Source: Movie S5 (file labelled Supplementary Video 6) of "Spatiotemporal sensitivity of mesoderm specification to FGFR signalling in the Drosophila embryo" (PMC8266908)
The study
The authors built a light-activated version of the FGF receptor Heartless (Opto-htl), switched on by 488 nm blue light, and use it to test what the timing, place and strength of this signal do in the mesoderm of Drosophila embryos.

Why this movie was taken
It is a control for the light exposure itself. The embryos are wild type (OregonR, OreR) and do not carry Opto-htl. They are kept under constant illumination (488 nm intensity of 1 mW at the sample plane, LED light base) and filmed on a bright-field stereomicroscope at 25 °C, from stage 5 (cellularisation) until the end of embryogenesis. There is no fluorescent marker; contrast comes from transmitted light only. One panel, with twelve embryos laid out in rows at the start. No clock or scale bar is visible in the frames supplied; the frame interval is not stated.

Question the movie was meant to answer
How do wild-type embryos fare under this constant illumination, and does each one hatch or not?

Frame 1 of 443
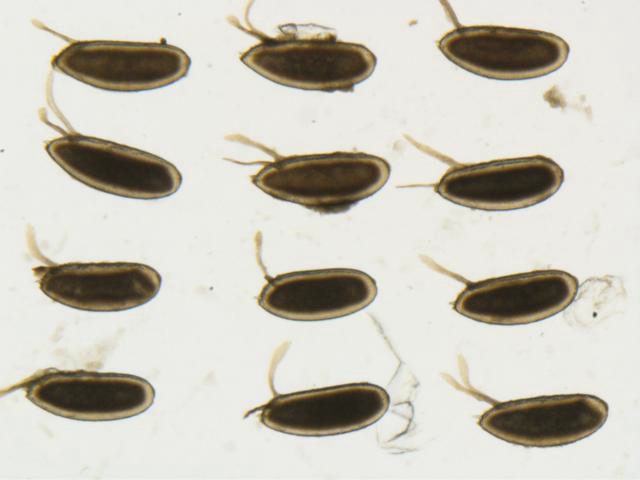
Each of these twelve wild-type embryos is developing inside its own eggshell, with the chorion still on. The paired dorsal appendages, respiratory extensions of that shell, mark the anterior dorsal end. The yolk that feeds the embryo until hatching blocks transmitted light and forms the dark core, while the paler rim is the yolk-poor cortex. In Drosophila at this stage, membrane grows inward between some 6,000 cortical nuclei and turns a syncytium into a single epithelium. Gastrulation then internalises the mesoderm, which normally spreads under FGF signalling through Heartless, before organs form, muscles begin to contract and the larva hatches.

These embryos lack Opto-htl, so blue light has no engineered receptor to switch on. Any arrest or failure to hatch would therefore point to phototoxicity, heating, handling or background lethality rather than ectopic FGF signalling.

Most embryos now show an even, unbroken rim around an undivided yolk mass, which fits cellularisation, although single cells are not resolved. Two seem older. In the third-row left embryo a pale oblique cleft cuts into the posterior yolk, probably the invaginating posterior midgut, so it may already be gastrulating; in the bottom-right embryo the rim is notched dorsally near the posterior pole, perhaps the start of the same movement. The batch is thus not perfectly synchronous, and hatching times should differ.

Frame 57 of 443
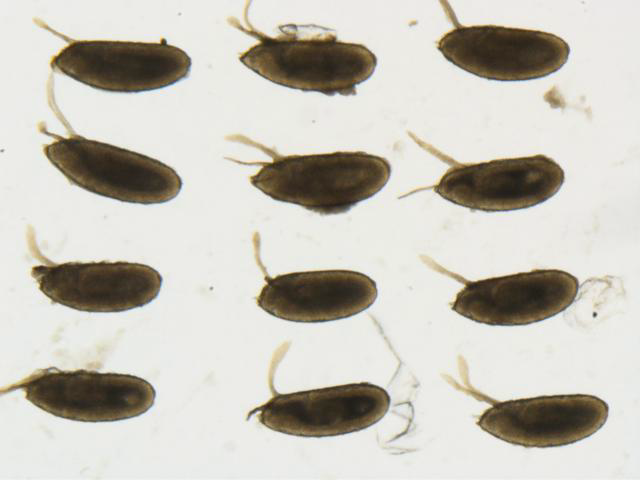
All twelve embryos have gone through gastrulation, so the light exposure has not stopped the first large cell movements. In each, the even pale cortex gave way to transient pale folds across the body, then to a thicker, grainier cell layer around a less sharply bounded yolk. This fits the epithelium buckling as mesoderm and gut primordia move inward, and the germ band then extending by cell intercalation. The pale rim probably vanished because the ordered columnar sheet became folded, dividing, multilayered tissue that scatters light.

The onset was staggered: most embryos had begun by frame 10, while the top-row middle and bottom-row left embryos followed by frame 20, and the bottom-row middle one by frame 29. Folding was quick; later change is slower, fitting germ-band extension. Pale pockets within the yolk, clearest in that last embryo and at the right of the second row, may be gut primordia or displaced yolk. Mesoderm spreading under native Heartless is expected now but cannot be resolved.

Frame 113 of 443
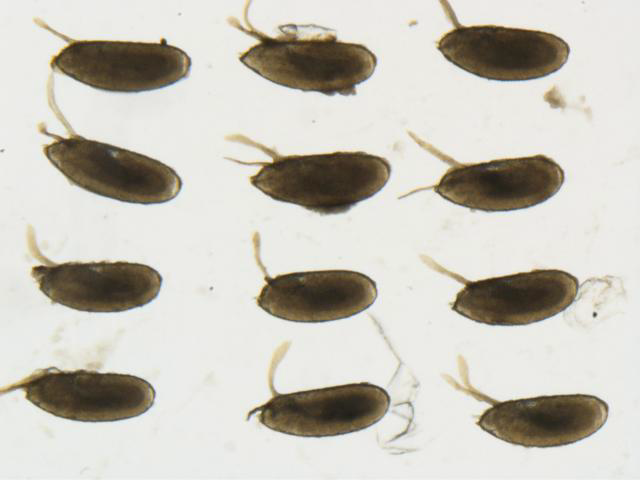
The embryos are probably moving from germ-band extension into retraction, when the folded-over trunk shortens back toward the posterior pole and the amnioserosa spreads over the yolk left exposed dorsally. In several, the yolk gathers into one smoother central mass within a thicker, paler tissue layer. By about frame 104 to 113, pale crescents edge the posterior pole and small pale patches appear dorsally, clearest at the left of the second row and the right of the bottom row. These may be fluid-filled gaps under the eggshell or thin amnioserosa; bright field cannot separate them.

The pale pockets in the second-row right and bottom-row embryos disappear around frames 66 to 85. This fits midgut primordia spreading along the yolk, though yolk shifting out of view could do the same.

The top-right and second-row middle embryos change least, so their stage is uncertain. None has hatched or visibly collapsed, so light has caused no obvious arrest so far.

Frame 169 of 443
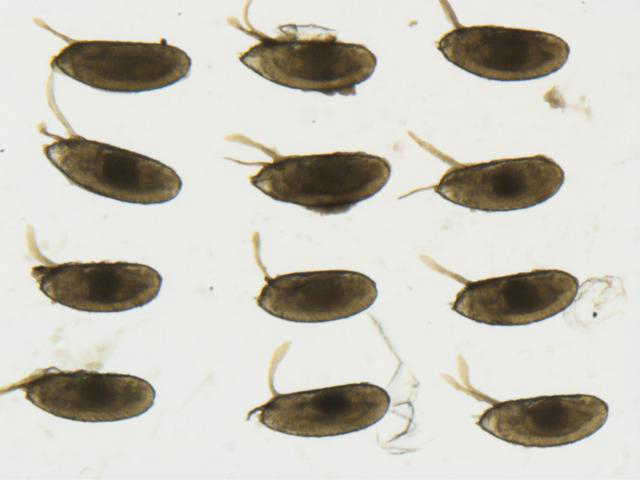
Most embryos are probably finishing germ-band retraction and entering dorsal closure, with the midgut enclosing the yolk. The long, diffuse yolk mass shortens into a compact mid-body block while the tissue ahead of and behind it clears. In other work, anterior and posterior midgut cells migrate along visceral mesoderm, meet and wrap the yolk, while flank epidermis closes over the amnioserosa. Neither cell sheet is resolved here.

The third-row left embryo shows the block early, by about frames 132 to 141, supporting its suspected head start. The second-row and third-row right embryos follow, then the second-row left and bottom-right ones. The top-right embryo also condenses its yolk, so it is progressing. The top-left, second-row middle and third-row middle embryos remain diffuse, from delay or orientation.

Posterior crescents and dorsal patches fade by about frame 141, which favours transient fluid gaps that retracting tissue fills. Paler anterior tips may reflect early head involution. No gut constrictions, hatching or clear arrest is visible.

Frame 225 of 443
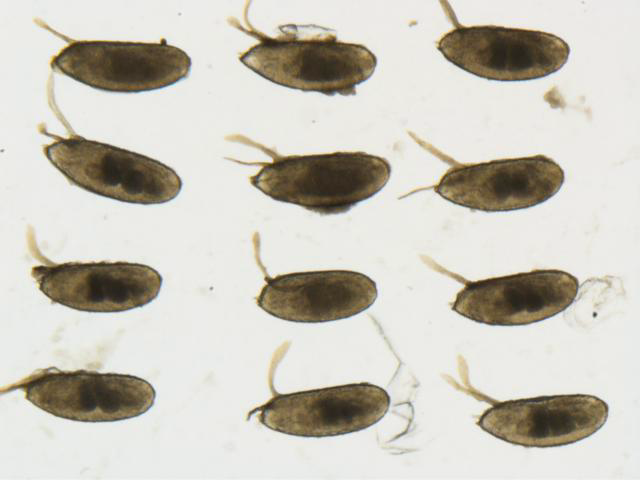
The midgut is beginning to subdivide in most embryos, placing them around stages 15 to 16. In eight of the twelve, the single yolk block first lengthens toward the posterior, by about frames 188 to 206, then splits into lobes separated by pale transverse clefts. The clefts appear from about frame 206 in the third row and by frames 216 to 225 in the others.

The yolk now lies inside the gut tube, so its outline reports gut shape. In other work, visceral muscle narrows the midgut at set positions, with Ubx, Dpp and Wingless patterning the central constriction. Since that muscle derives from mesoderm that spreads under native Heartless, these clefts indirectly suggest earlier mesoderm development succeeded under the light.

The top-middle and third-row middle embryos have better-defined blocks without clear clefts. The top-left one is condensing more slowly, while the second-row middle one remains diffuse, so delay, orientation and arrest remain possible there. None has hatched.

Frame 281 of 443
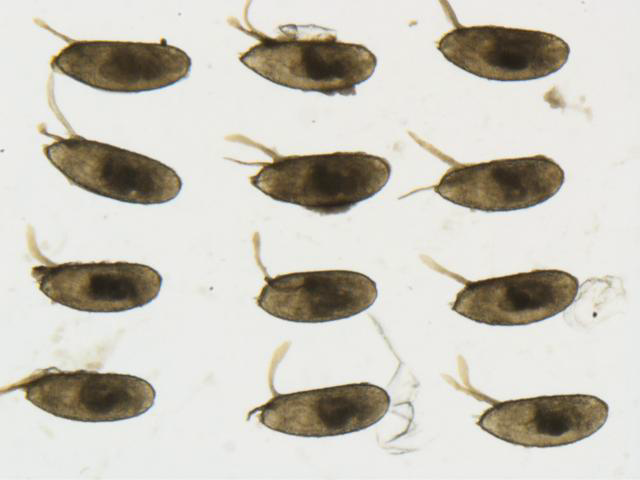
The embryos begin to move in this interval, so their muscles can now contract. Through frame 240 the yolk outline changes only slowly and smoothly. From about frames 245 to 265 it starts to jump from one frame to the next in ten of the twelve, the second-row right first, and by about frame 271 in the second-row middle embryo too; the top-left one shows only an isolated jerk near 270. The shells stay still, so this is the embryo moving inside. In other work, the first movements at stage 16 are brief twitches made by the muscles themselves, before nerves drive them (PMC3631234). Frames this far apart cannot show single contractions.

The slower embryos also subdivide their midguts, which argues against early arrest in any of them. Clefts form in the top-middle and third-row middle embryos by about frames 236 to 240, in the second-row middle one by about 246 to 252, and in the top-left one, the last, by about 256 to 264. All twelve have thus probably built a contractile visceral muscle sheath, and the staggered order suggests delay or age differences.

In the others, the clefts last to about frame 244 and most give way by 253 to 262 to compact, irregular yolk masses whose outlines keep changing. In other work, the chambered midgut lengthens and coils, so overlapping loops would hide clefts, and the new movements displace the yolk as well. All twelve remain in their shells.

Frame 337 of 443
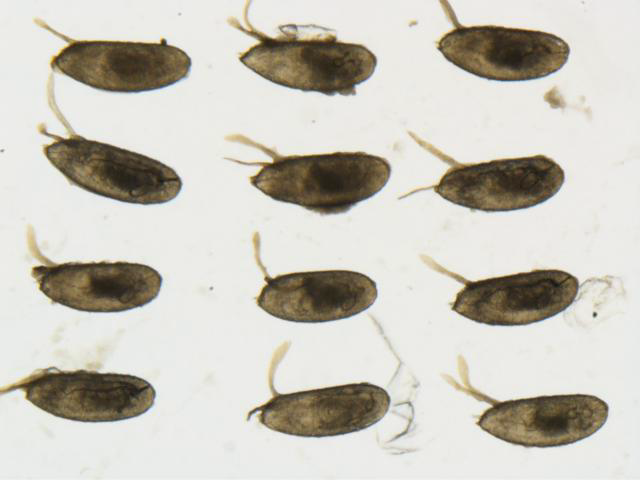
Four embryos have probably filled their tracheae with gas, a stage 17 step that prepares the larva to breathe air. Sharp dark lines appear along the trunk in the second-row right embryo from about frame 330, and in the second-row left, bottom-left and third-row right embryos between about 333 and 335, several reaching the posterior pole, where the spiracles form. In other work, the epithelium clears liquid from the lumen and gas replaces it quickly; the gas–tissue boundary then refracts light, so existing tubes suddenly show. Gas filling also needs differentiated body-wall muscle, though not visceral or cardiac muscle (PMC4736026), so these lines are indirect evidence that somatic mesoderm matured under the light.

Fine loops emerge earlier, from about frames 300 to 328, around the posterior yolk in most embryos, starting with the bottom-right one. These are probably hindgut, coiled midgut or Malpighian tubules, the last perhaps darkened by urate, and the yolk mass thins around them.

The top-left embryo starts sustained movement only at about frames 295 to 304, some 30 to 60 frames after the others, so it is late but has working muscle. It and the second-row middle embryo show no tracheal lines yet. None has hatched, but most have reached late organ maturation.

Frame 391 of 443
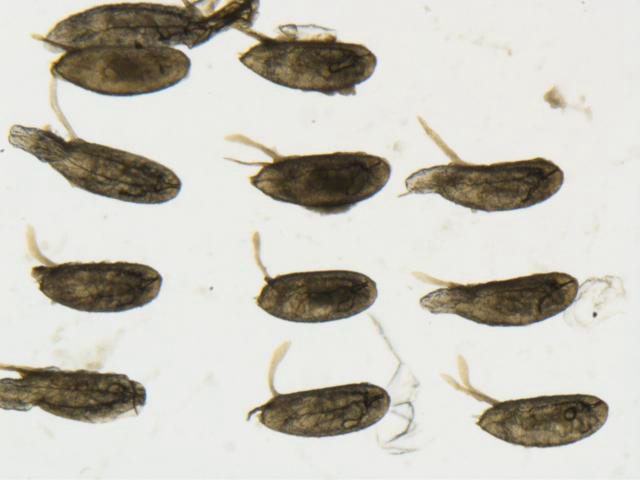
Hatching has begun: five larvae push out head-first, at the dorsal-appendage end where the shell has its operculum. The second-row right animal emerges at frame 378, the third-row right and bottom-left at 379 and the second-row left at 382. These are the four whose tracheae filled first, and each follows its own gas filling by about 45 to 50 frames. They advance little by frame 391, with their tails still inside. The top-right animal pushes out its head in place at frame 389. In other work, peristaltic muscle waves and mouth-hook movements rupture the vitelline membrane; neither is resolved here. Emergence still suggests that working muscle and nerve developed under the light.

Seven more embryos fill their tracheae first: the top-right and third-row left at about frame 342, bottom-right about 346, bottom-middle 349, top-middle about 358, third-row middle about 364 and second-row middle about 370. The last two were therefore slow, not arrested. Only the top-left embryo keeps its yolk block and lacks clear tracheae, although its contents still move.

Between frames 390 and 391 the top-right animal leaves its place, and a larva with a crumpled shell and appendages trailing from its tail appears against the top-left embryo. It is almost certainly the same animal, towing its own shell.

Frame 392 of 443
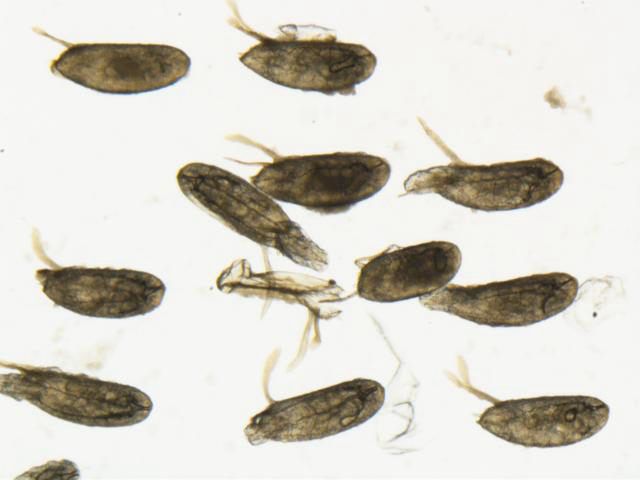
Hatching is now complete for the top-right larva. An empty shell, collapsed but still bearing its dorsal appendages, lies in the third row, and the larva has left the top-left embryo; part of a body at the bottom edge may be it. The shell carries a dark speck that sat on the top-left eggshell until frame 391 and is now missing there, so this is the shell that was being towed past that embryo. The larva dragged it, shed it and crawled on, although the path between frames is unseen.

Such travel needs working body-wall muscle, and in other work it is driven by peristaltic waves under motor circuits. The probable second-row left larva, still half enclosed, has been moved and turned, and the probable third-row middle embryo has been pushed against its right-hand neighbour. A crawling larva could have shoved both, so their displacement is not evidence that they hatched.

The bottom-middle animal now pushes out a pale anterior end, so another has begun hatching. The top-left embryo still retains its yolk block.

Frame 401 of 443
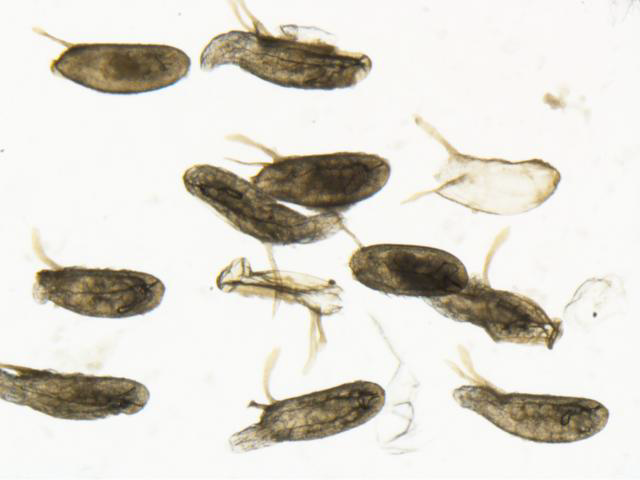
The second-row right larva completes hatching, the first exit in this group that can be followed from start to finish. Its head, out since frame 378, retracts slightly at frame 393, then extends and bends sideways by frames 395 to 397. Most of its body is out by frame 398, it swings at a right angle to its shell by frame 399, and its shell is empty at 400. Some twenty frames half-emerged are thus followed by an exit in about five: the slow phase is getting the front free, and once the widest part has cleared the opening, the body probably slides out with little resistance. Such bending and lengthening requires working body-wall muscle and motor circuits. The clear shell left behind shows that the earlier darkness came from the animal.

The bottom-right larva emerges from frame 393, the top-middle one from frame 398, and the third-row left animal pushes out a small pale tip. The second-row left larva flexes its head but stays caught, while the third-row right one twists its shell, probably turning its still-enclosed neighbour. The top-left embryo keeps its yolk block, without emerging.

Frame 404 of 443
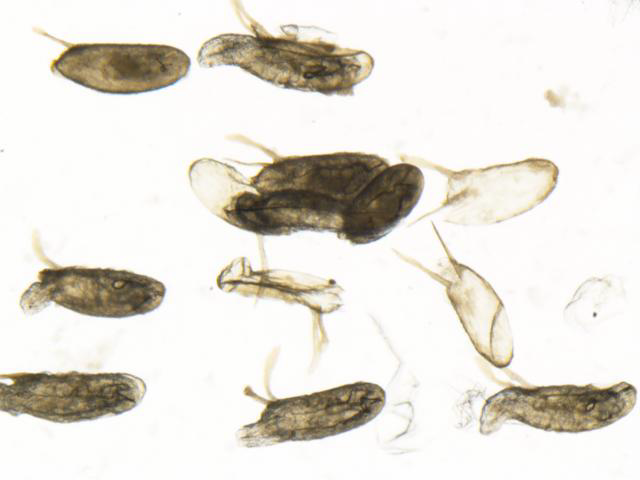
The third-row right larva frees itself by bending widely to alternate sides, with its tail still held in the shell. Its front arches past the enclosed neighbour at frame 402, stretches the opposite way at 403, and by 404 only the clear shell with its appendages remains. Such reversals probably reflect alternating contraction of left and right body-wall muscles. Lengthening narrows the body and helps pull the tail free.

The long-caught second-row left larva contracts at frame 403, then vacates the rear of its shell by 404, its body probably now under the second-row middle embryo. Overlap hides whether it is fully out or the other larva lies there too. The enclosed third-row middle embryo is shoved again.

The third-row left and bottom-right heads extend further. The top-middle and bottom-left tails pull away from their shell ends. The top-left embryo stays enclosed with yolk; a faint posterior line could be hindgut or trachea, hinting at delay, not early arrest.

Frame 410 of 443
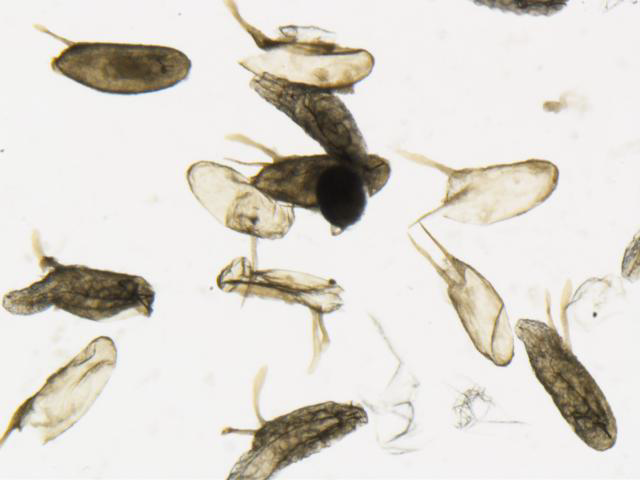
Three more larvae finish hatching, bringing the empty shells to six and strengthening the case that this light is tolerated. The top-middle larva slides out at frames 405 to 406, curls against the top-left embryo and leaves by 408. The bottom-left one exits between 407 and 408, swinging its shell round. The second-row left larva, confirmed as the body overlapping its neighbour, shortens at 407, arches over it at 408 to 409 and is free at 410.

A freed larva crawls through at frames 405 to 406; its serrated outline probably reflects denticle belts, which in other work grip the substrate.

The third-row left, bottom-middle and bottom-right heads withdraw around 405 to 407, then re-extend, fitting repeated bouts of body-wall contraction that push haemolymph forward. The bottom-right shell also turns, perhaps shoved.

The still-enclosed third-row middle embryo is tipped nearly on end, so its blackness reflects a longer light path, not death. The top-left embryo retains yolk and does not emerge.

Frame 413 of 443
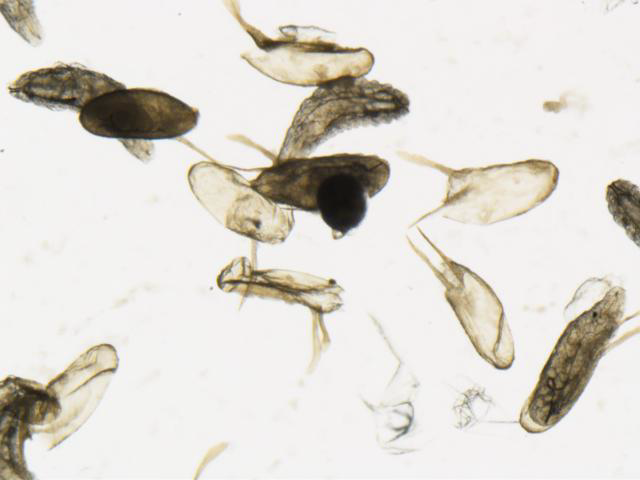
The bottom-middle larva probably completes hatching: its enclosed body is replaced by a tightly bent, shell-free body at frames 411 to 412, which is gone by 413, leaving only a dorsal appendage at the edge. Its strong C-shaped bend fits one-sided body-wall muscle contraction, but a passing larva could be the one seen.

A free larva curls against the top-left embryo at 411 and turns it end for end by 413, which shows the force larvae apply, not movement by the embryo. The new view reveals fine dark lines and pale bands across the yolk, fitting hindgut or tracheae and a subdivided midgut. That favours delayed organ formation over early arrest, although the larva's own tracheae overlap some of it.

The third-row left head withdraws and re-extends, then the animal and its shell vanish from their place; a dark body now lies against the bottom-left shell, so its exit is unconfirmed. The bottom-right tail has pulled forward. The second-row middle and third-row middle animals remain enclosed.

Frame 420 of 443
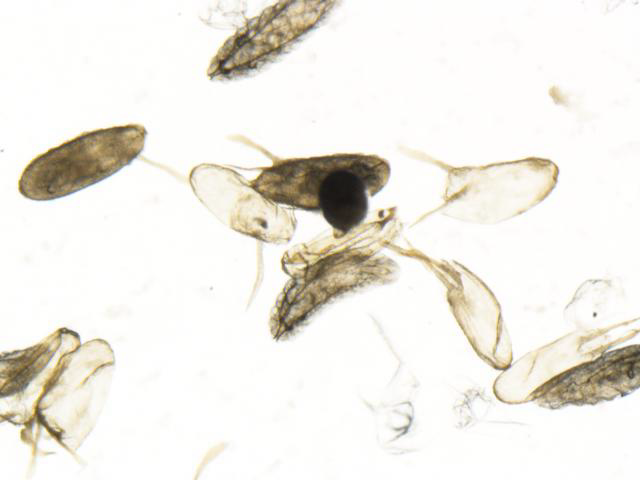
The bottom-right larva completes hatching after its long, half-emerged pause. Its tail has drawn forward from the shell end by frames 414 to 416, and by 417 the shell is clear, again fitting slow work to free the front and then a quick exit. A second clear shell beside the bottom-left one by 418 is probably the third-row left animal's; the overlapping body leaves its exit uncertain.

Free larvae now crawl by about a body length or more between frames. Paired dark lines run lengthwise through several, probably gas-filled dorsal tracheal trunks. One larva carries the top-middle shell out of view by 416, and another pushes the collapsed third-row shell against its enclosed neighbour by 419 to 420, so this movement says nothing about the enclosed animal.

With the larva gone from 415, the top-left embryo shows pale patches and a fine curved line at its posterior end, supporting delayed organ formation. Its contents shift between frames 415 and 418 while its shell and the empty shells nearby stay still, so it is probably alive and contracting. It, the second-row middle and the third-row middle animals remain enclosed.

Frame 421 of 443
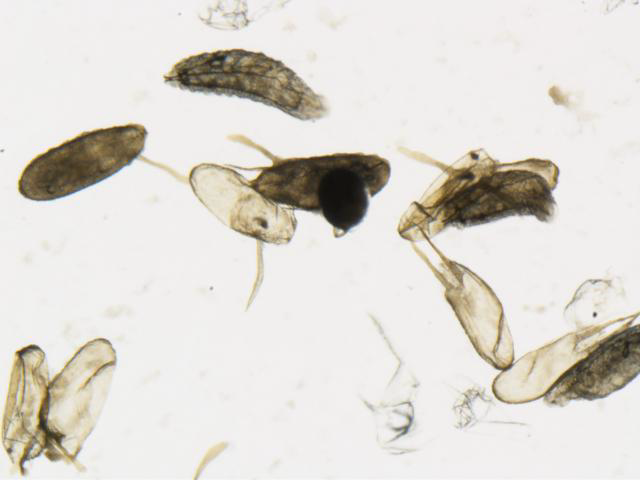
The third-row left larva has almost certainly hatched. The dark body overlapping the bottom-left pair is gone, and both shells are clear, so whichever larva was lying there, neither shell still holds an animal. That probably brings the hatched total to nine of twelve, although the bottom-middle animal's last steps took place partly out of view.

Free larvae remain vigorous. One apparently drags or pushes the collapsed third-row shell about a body length, onto the empty second-row right shell, within one frame interval. The shell probably caught on its cuticle, and the load shows how much force its body-wall muscles generate. Another larva comes fully into view above the second row, its lengthwise dark lines converging on a narrow end, as dorsal tracheal trunks do toward the posterior spiracles.

The third-row middle embryo stays on end after the shell leaves, showing it needs no continuing push to remain tipped. It and the top-left and second-row middle animals still do not emerge.

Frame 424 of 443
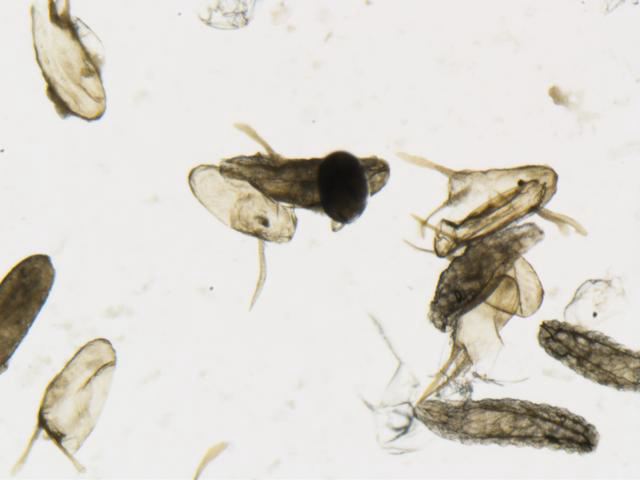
The second-row middle larva has probably begun hatching, the tenth animal to do so. It still lies within its shell outline at frame 423, but by 424 a rough-edged front extends past the dorsal appendages and over the neighbouring empty shell, while the opposite shell end pales as the tail draws forward. A crawling larva lying across it could look similar, so its exit needs confirming. If it holds, this animal's slow yolk condensation and late tracheal filling reflected delay, not arrest.

The third-row middle embryo shifts slightly and presents a longer outline, probably nudged by that emerging neighbour rather than moving itself.

Hatched larvae remain active, bending into arcs and straightening between frames; three now crowd the right side, dragging and folding the empty shells. The top-left embryo disappears from its place between 423 and 424, and a smooth, dark, intact body at the left edge is probably it, carried there by an unseen larva. It has not visibly hatched.

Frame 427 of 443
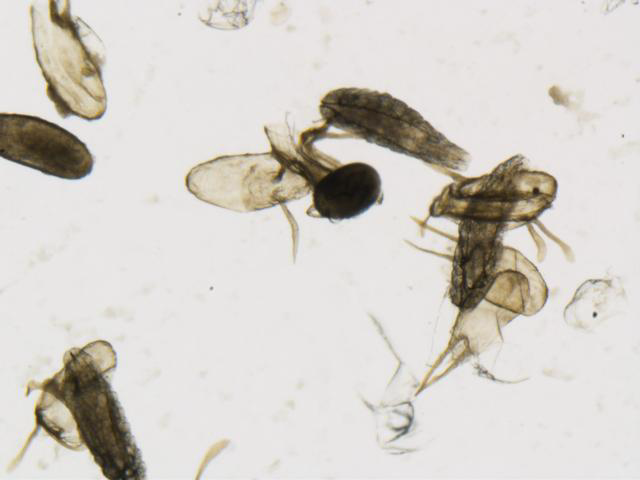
The second-row middle larva completes hatching, confirming it as probably the tenth of twelve and supporting delay, not arrest, in that animal. Its front swings away from the empty neighbouring shell at frame 425 and curls into a thick bend by 426, while the vacated shell end clears behind it. By 427 a full-length larva lies beside a collapsed shell, one end still touching the pulled-out appendages, probably because shell or membrane clings to the tail. The bend fits one-sided body-wall contraction levering the rear free. This animal went from first emergence to exit in about four frames, with no long pause.

That effort also turns the third-row middle embryo: it shows a longer profile with paler patches at 425 to 426, then tips back nearly on end. With its tracheae filled since about frame 364, it is a late embryo that has stayed enclosed, not one that stopped early.

The top-left embryo is turned and shifted along the left edge by 425, then stays in place, intact and yolk-filled, so a larva probably pushed it. Other larvae shorten, lengthen and drag shells, showing sustained motor function under the light.

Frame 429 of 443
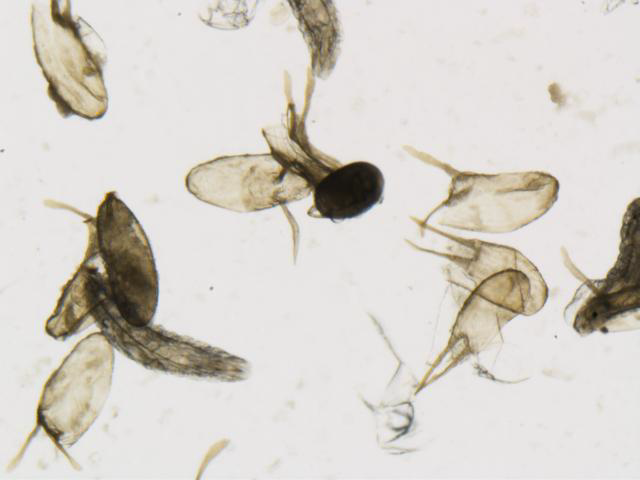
The second-row middle larva is now fully free: it has left by frame 428, and only its collapsed shell and upright appendages remain. That leaves ten of twelve probably hatched, with the third-row middle embryo still on end and unopened. Dark lines inside it shift between frames 428 and 429 while its outline holds still, so it is probably moving within its shell.

The hatched larvae remain strong crawlers, all passing out of view at 428 before at least three bodies return by 429. One on the right appears tangled with an empty shell, probably the one that left the nearby pile at 428. On the left, a bottom-row shell is missing at 428 while a clear shell lies beside the top-left embryo; by 429 shell, embryo and a stretched larva lie together well inside the field. The larva probably hauled both, using waves of body-wall contraction, with the shell snagged on its cuticle.

The top-left embryo was therefore carried. It shows uneven dark yolk with paler areas and a narrow clear gap along one flank, possibly fluid under the shell. Its shell looks unbroken. It was moving inside a few frames earlier, so delay is the likelier reading, but being towed now hides any movement of its own.

